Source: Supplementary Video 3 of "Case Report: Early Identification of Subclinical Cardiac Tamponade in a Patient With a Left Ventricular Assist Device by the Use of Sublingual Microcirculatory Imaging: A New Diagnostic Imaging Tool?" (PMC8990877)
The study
The authors repeatedly filmed the microcirculation under the tongue of one 39-year-old man with severe heart failure, before and after he received a continuous-flow left ventricular assist device (HeartMate II), at several time points up to discharge.

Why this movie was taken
It is the recording from day 10 after implantation, one of four time points shown as videos. It was made with a hand-held Cytocam incident dark-field (IDF) microscope placed on the sublingual tissue. The image is a single greyscale panel without added dye; red blood cells appear dark, so blood-filled vessels (capillaries and venules) stand out against paler tissue. The published caption mentions red arrows and an asterisk, but none are visible in the first and last frames. The field of view shifts between those frames, so whole-image movement must be separated from movement inside vessels. Frame interval and scale are not stated, and no clock or scale bar is visible.

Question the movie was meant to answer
What is the state of red blood cell flow and of the small vessels under the tongue at this time point?

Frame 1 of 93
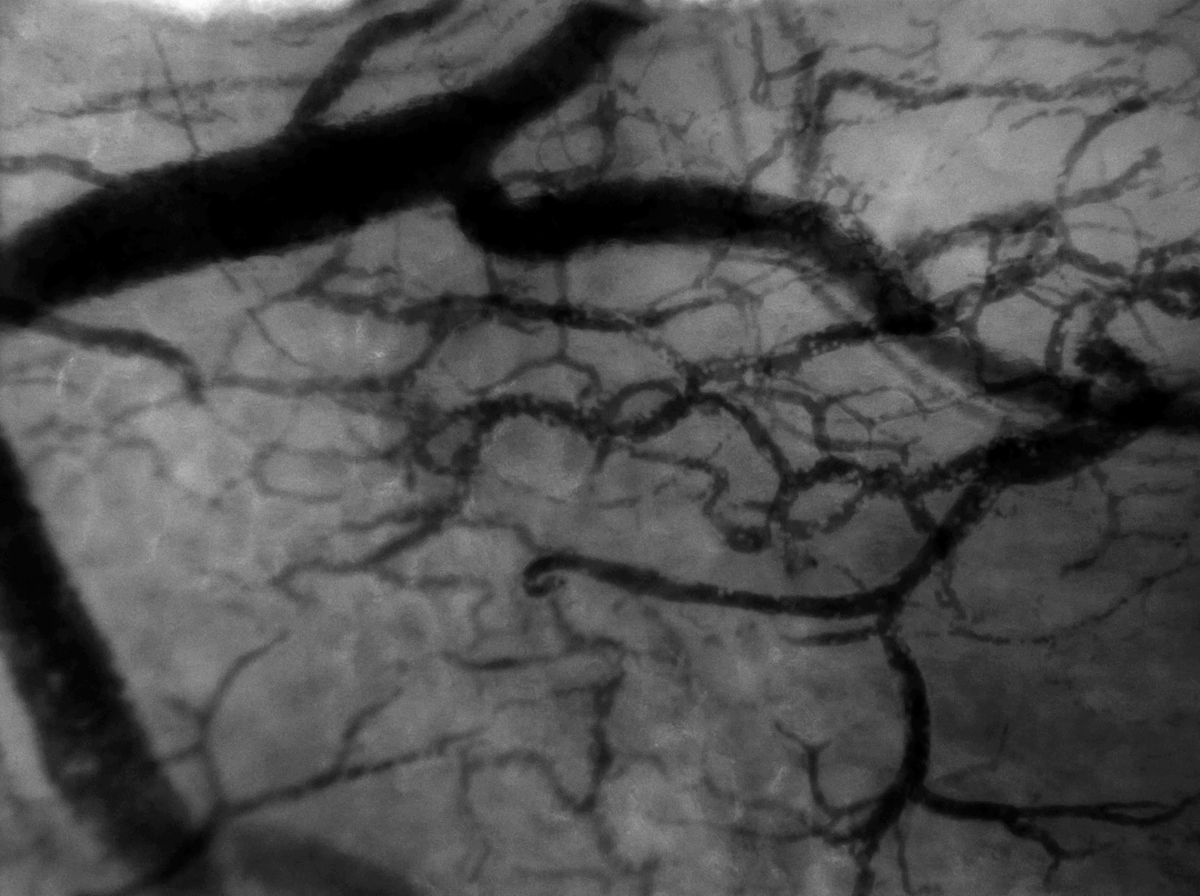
The sublingual mucosa is fed by arterioles that branch into capillaries about one red cell wide, where oxygen leaves haemoglobin; the capillaries drain into converging venules. Haemoglobin absorbs the light, so the contrast is the red cell column itself: vessel walls, plasma and any vessel empty of cells go unseen. Normally, the heart's output and arteriolar tone together keep red cells streaming through most capillaries. In this patient a continuous-flow pump has assisted the left ventricle for ten days, and the recording asks whether that support reaches the smallest vessels as steady flow through a dense, filled network.

At this moment the bed is well filled with blood. Broad trunks, probably collecting venules, are packed with red cells and receive narrower tributaries, and many fine capillaries between them also carry cells, so the network is not widely emptied. In the winding, looped vessels near the centre the column looks beaded, which could be red cell clusters separated by plasma, in moving or standing blood, or an uneven wall. The columns beside the large trunk look smoother, more likely because they lie slightly out of focus than because cells blur in flight, since this type of instrument lights the tissue in very short pulses [PMC4512989]. The tortuosity may be ordinary anatomy or remodelling. One frame shows filling, not flow; speed and direction need the following frames.

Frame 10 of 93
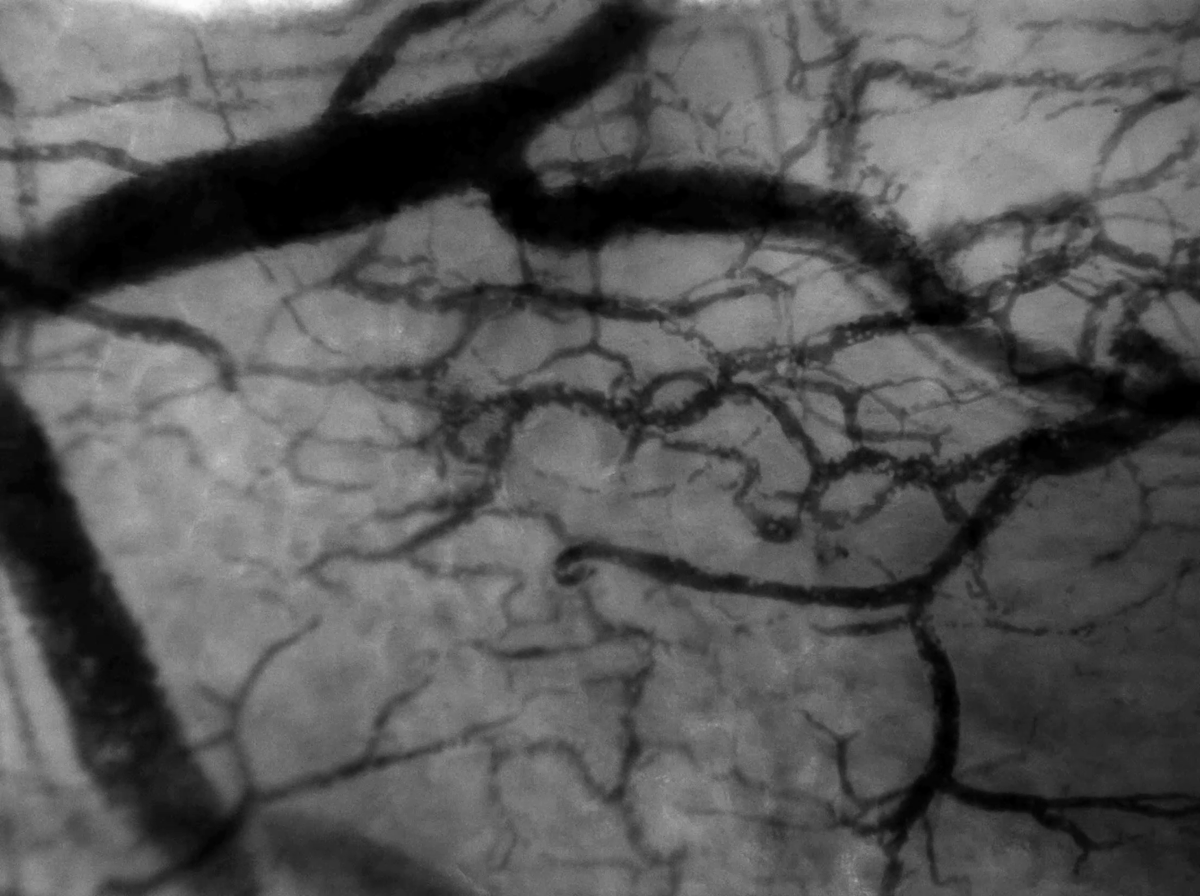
Red cells creep along the thin vessel that runs beside the oblique trunk, on the feeder's side. Its dark segments and pale plasma gaps shift together toward the confluence, by nearly half the trunk's width over the interval, while the vessel's own course and the capillaries crossing it stay put. This is flow inside a vessel, and it is slow enough to follow from frame to frame.

The winding central venules do not show the same. Their notches and beads keep their places along the wall and vary mostly in sharpness, as slight refocusing would cause. An uneven wall or standing red cells would look like this, and fast streaming between fixed margins would also be hidden, so flow there is undecided.

The sideways slide of the whole network is tissue or probe movement, since branch points shift together. Allowing for it, trunks and tributaries keep their calibre and the fine capillaries stay filled. The large trunks are too densely packed with cells to judge their flow.

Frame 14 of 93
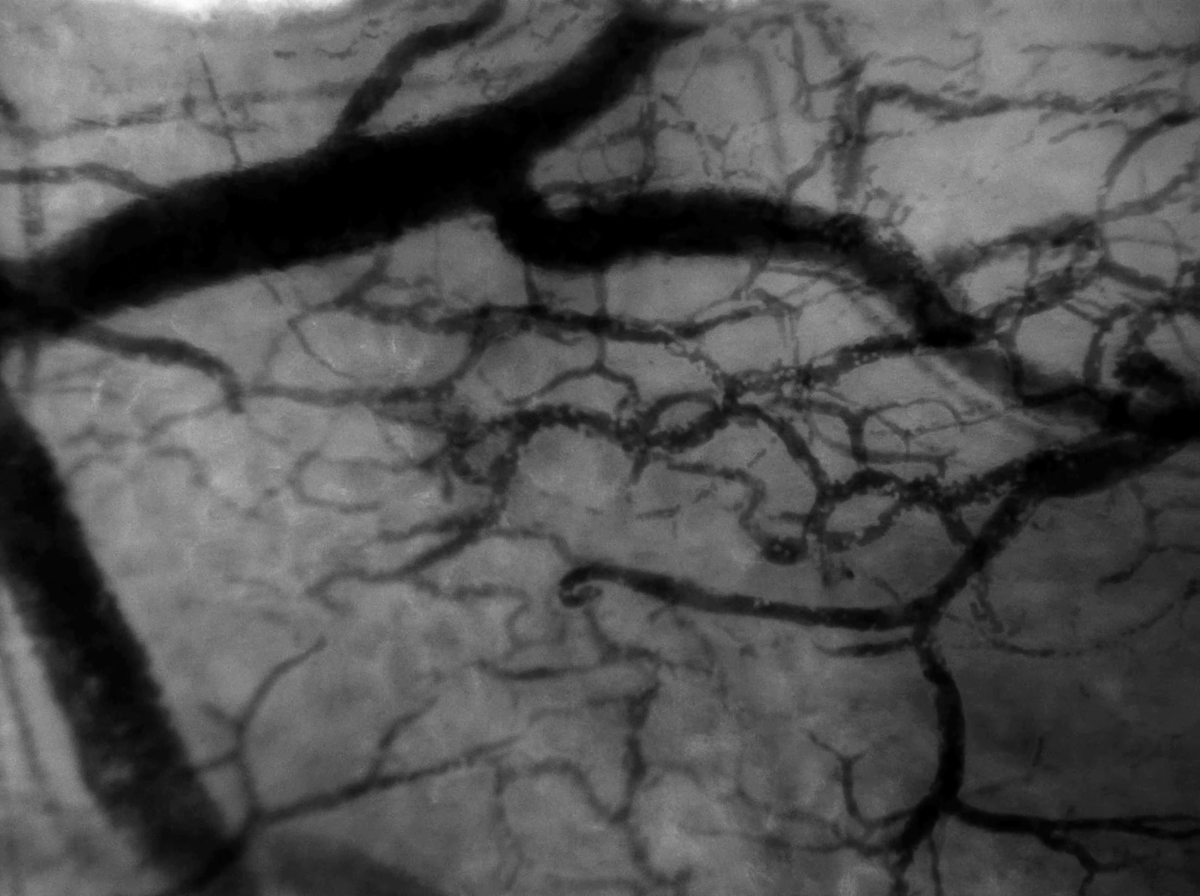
The thin vessel beside the oblique trunk shows stop-and-go flow: its red cell segments run on toward the confluence and then come to a halt by the end of the interval. The crossing capillaries do not stop or shift with them, so the pause belongs to the blood. A brief stop can come from low driving pressure, from back-pressure downstream or from the probe resting on the mucosa; the movie does not separate these.

The rest of the network stays filled and its venules hold their calibre. A soft pale spot appears over the branch that descends from the hooked venule's junction, while similar spots lie over tissue without a vessel, so it is probably debris or a bubble in the saliva film and not a gap in the blood.

The central venules and the small venule joining the large trunk keep their beads and scalloped margin in place, which shows neither flow nor its absence. The steady calibre says little about the pump, because arterioles and capillaries normally damp the pulse before blood reaches venules.

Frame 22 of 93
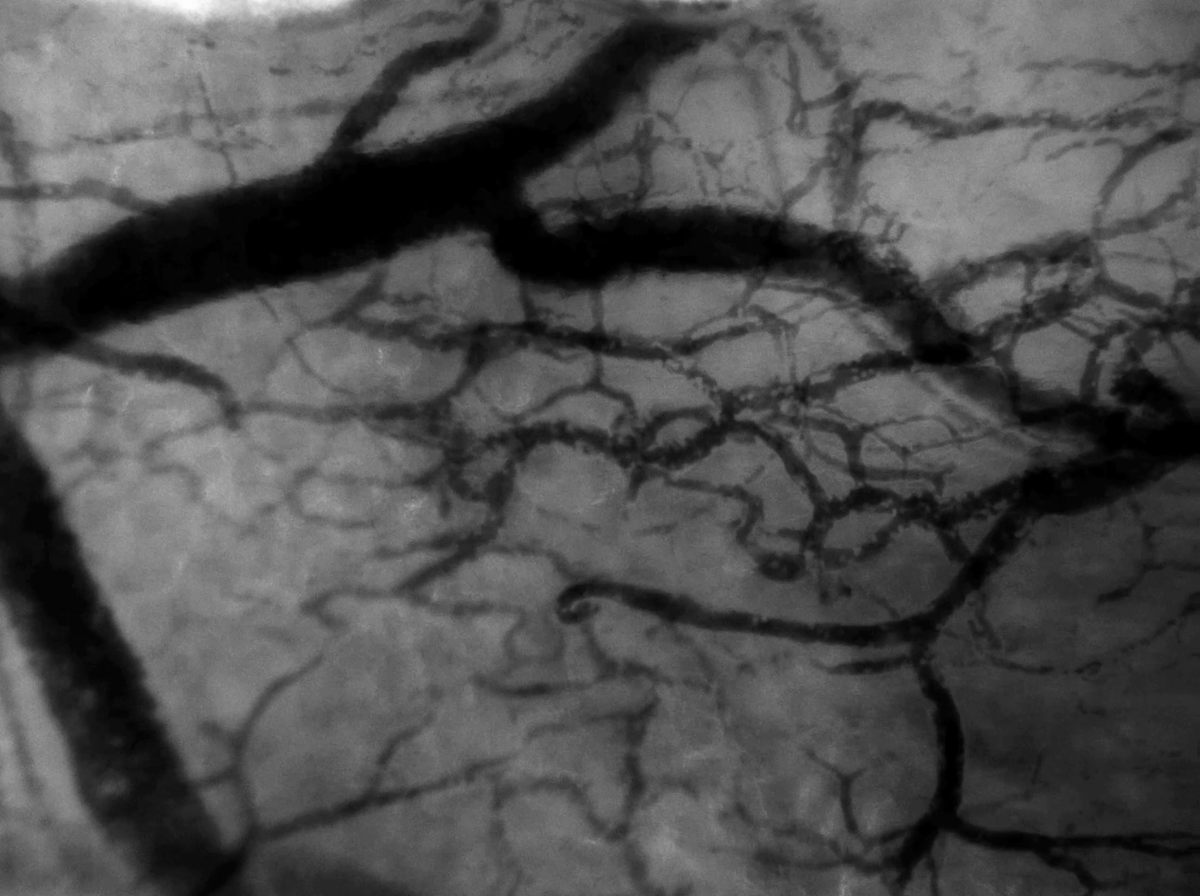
Red cells in the thin vessel beside the oblique trunk pause, slip back a little and then resume their creep toward the confluence. Such starting, stopping and brief reversal is recognised elsewhere as a sign of probe pressure on the tissue [PMC4722634], although weak driving pressure could do the same.

The mucosal network otherwise stays filled, and no branch empties, opens or changes calibre. The trunk, its tributaries and the fine mesh drift together, so this is tissue or probe movement. A few faint capillaries, such as the ring below the hooked venule, become slightly clearer while others fade; a small change of focal depth explains this better than recruitment.

The central venules keep the same notches along their walls, and the small venule beside the trunk keeps its scalloped margin throughout. Passing red cell clumps should reshape such an edge, so an uneven wall or standing cells is the better reading. Pale spots drift over both vessels and bare tissue near the hooked venule, as material on the mucosal surface would.

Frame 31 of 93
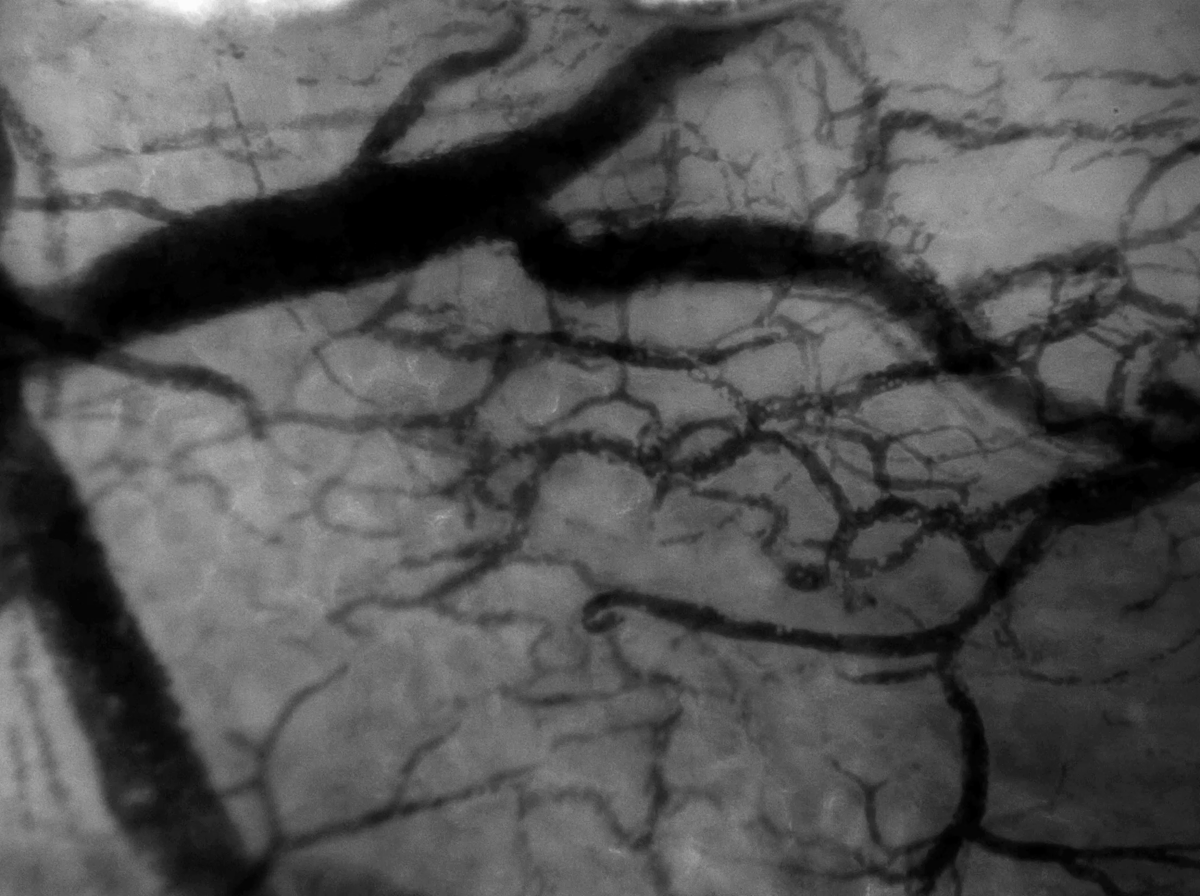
Red cells keep creeping toward the confluence in the thin vessel beside the oblique trunk, quickening near the end of the interval. A wide plasma gap between two dark cell segments can be followed moving that way past the capillaries that cross it, so direction is secure here although speed in real units is not.

Trunks, tributaries and fine capillaries stay filled at unchanged calibre. The tissue keeps sliding under the probe, which brings more of the confluence into view, where the steep trunk and the oblique trunk meet or cross at a third large vessel. That vessel was outside the field before, so it is not newly perfused.

The small venule below this confluence keeps its pale notches at the same places along its lower margin; they look crisp and then soft, which fits refocusing on an uneven wall. The pale gaps in the feeder across the oblique trunk also hold their positions. The central venules likewise keep their bead pattern, so none of these three vessels shows flow.

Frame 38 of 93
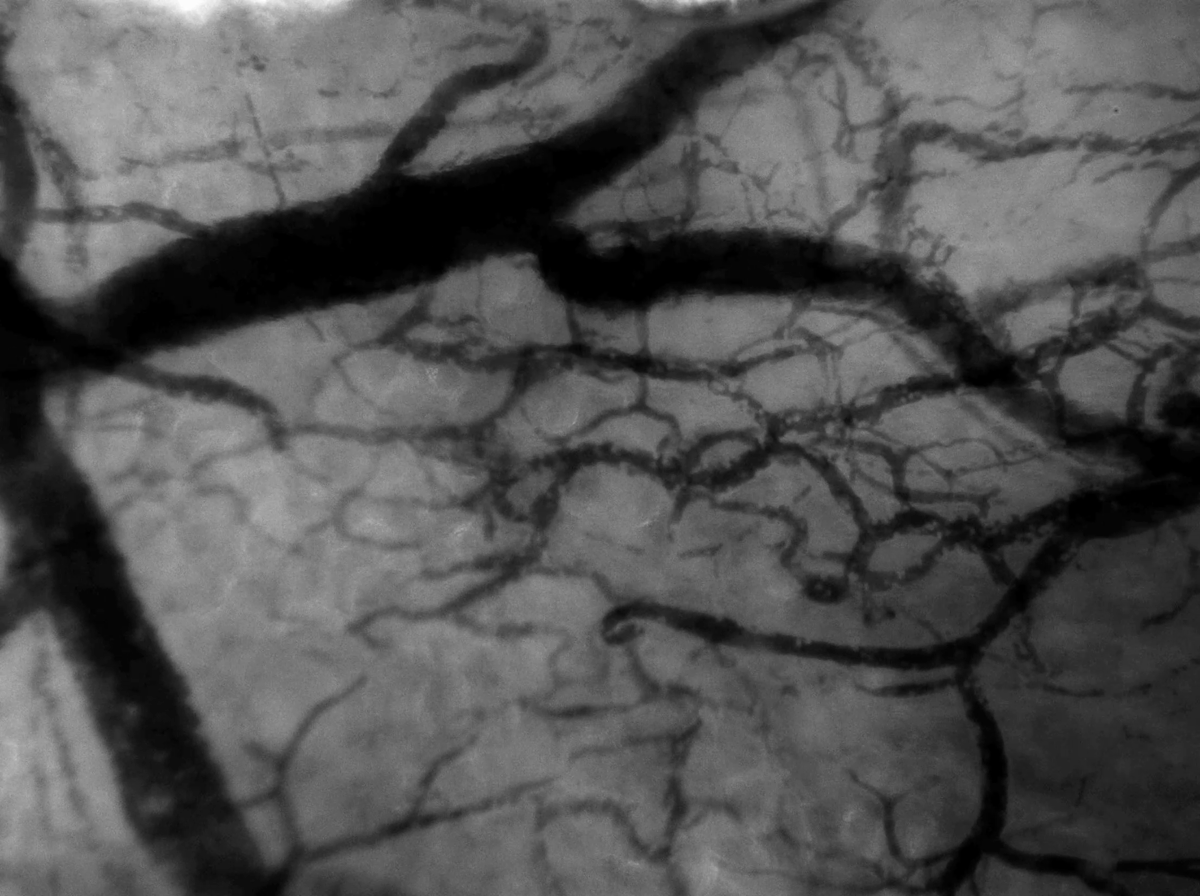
The thin vessel beside the oblique trunk still carries red cells toward the confluence, but the creep slows over the interval. Elsewhere the bed is stable: the trunks, central venules and fine capillaries remain filled, and no vessel narrows, empties or opens. Continued tissue or probe drift exposes more of the confluence, including a branch meeting or crossing the steep trunk; it has come into view rather than been recruited.

The small vessels beside the confluence do not show moving blood. In the venule below it the notches stay at the same places and change only in depth and sharpness, and the feeder's pale gaps keep their positions, so uneven walls or standing cells seen at changing focus explain them best.

A soft pale spot comes to lie partly across the edge of the hooked venule. It extends over the neighbouring tissue, so it is probably surface material rather than plasma within the column. The steep trunk's pale flecks keep their places relative to its wall and do not reveal its flow.

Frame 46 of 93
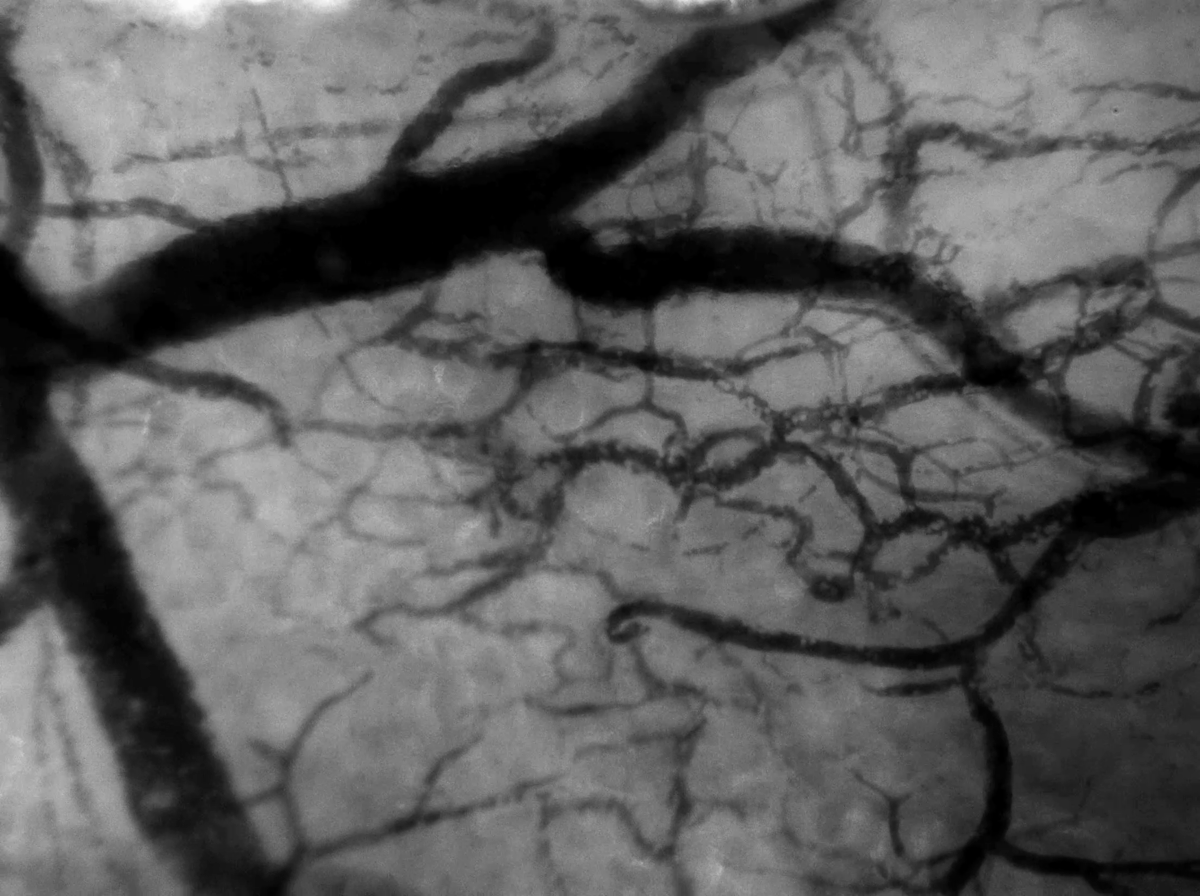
Red cells in the thin vessel beside the oblique trunk slow, stop and begin to run back, away from the confluence, so flow there is to-and-fro and not steady delivery in one direction.

The soft pale bodies over the oblique trunk are probably not in its blood. One lies over the tissue beside the trunk, appears over the column, and reaches the opposite wall within a few frames, moving across the trunk rather than along it. Another, at the same wall where a small tributary joins, makes the tributary look paler and then lies over the column again. Others slide along the hooked venule and, at the same time, over bare tissue toward its junction. Bubbles or shed epithelial cells in the saliva film would do this; white cells or plasma confined by a wall would not. The trunk therefore remains too densely packed to judge.

The steep trunk's flecks keep place with its wall. The venules hold their calibre and the capillary network stays filled.

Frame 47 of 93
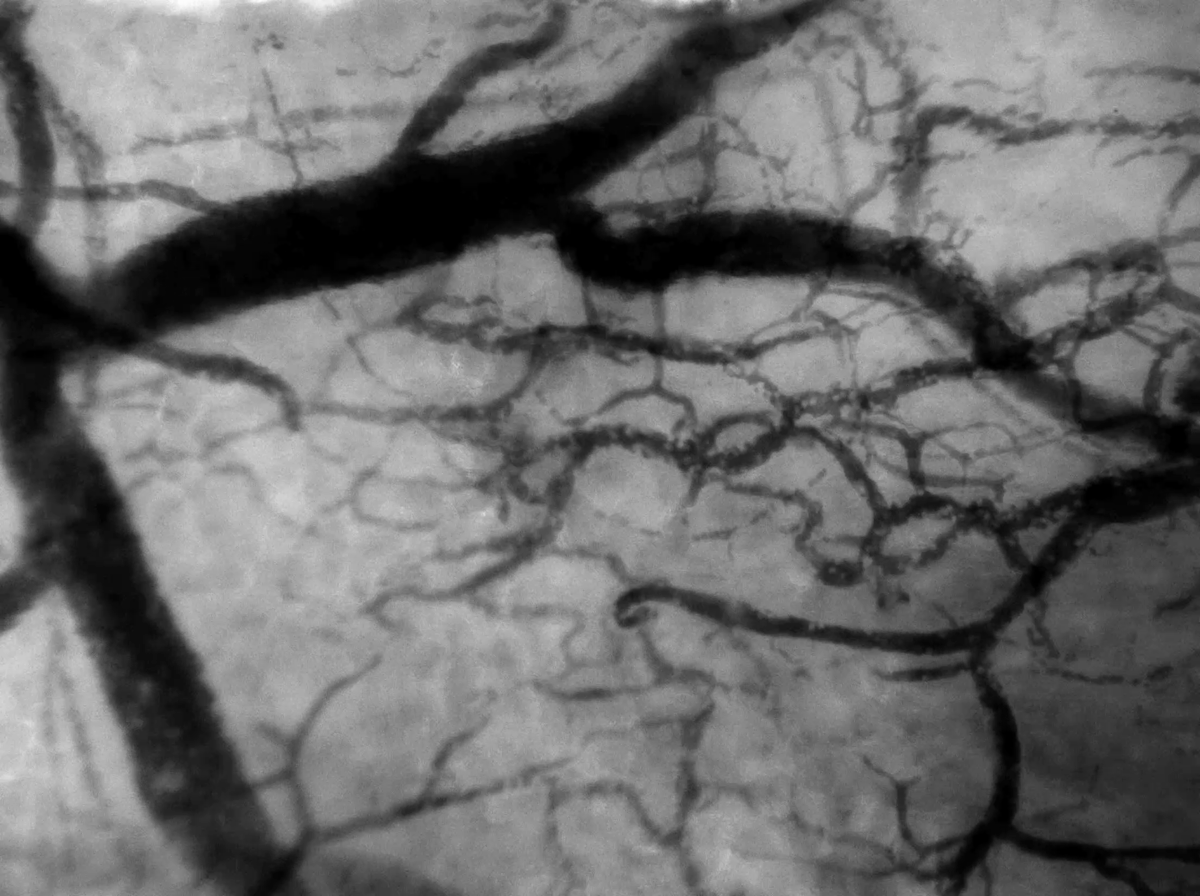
The red cell columns show no resolvable change between these two frames, apart from a slight further movement away from the confluence in the thin vessel beside the oblique trunk. The soft pale body that lay over the oblique trunk is gone in one step, while similar bodies lie over the hooked venule and over tissue beside its junction. Since such bodies have crossed vessel walls, its departure is probably movement on the mucosal surface and says nothing about flow in the trunk.

The feeder across the oblique trunk keeps its most distinct pale gap at about the same place relative to the bend in its wall, and the steep trunk's flecks keep theirs. Neither is carried along by blood; they may reflect an uneven wall, a vessel crossing at another depth, or standing or adherent cells.

Calibres and capillary filling are unchanged. The broad vessel edge appearing beyond the steep trunk's lower end has drifted into view, not opened.

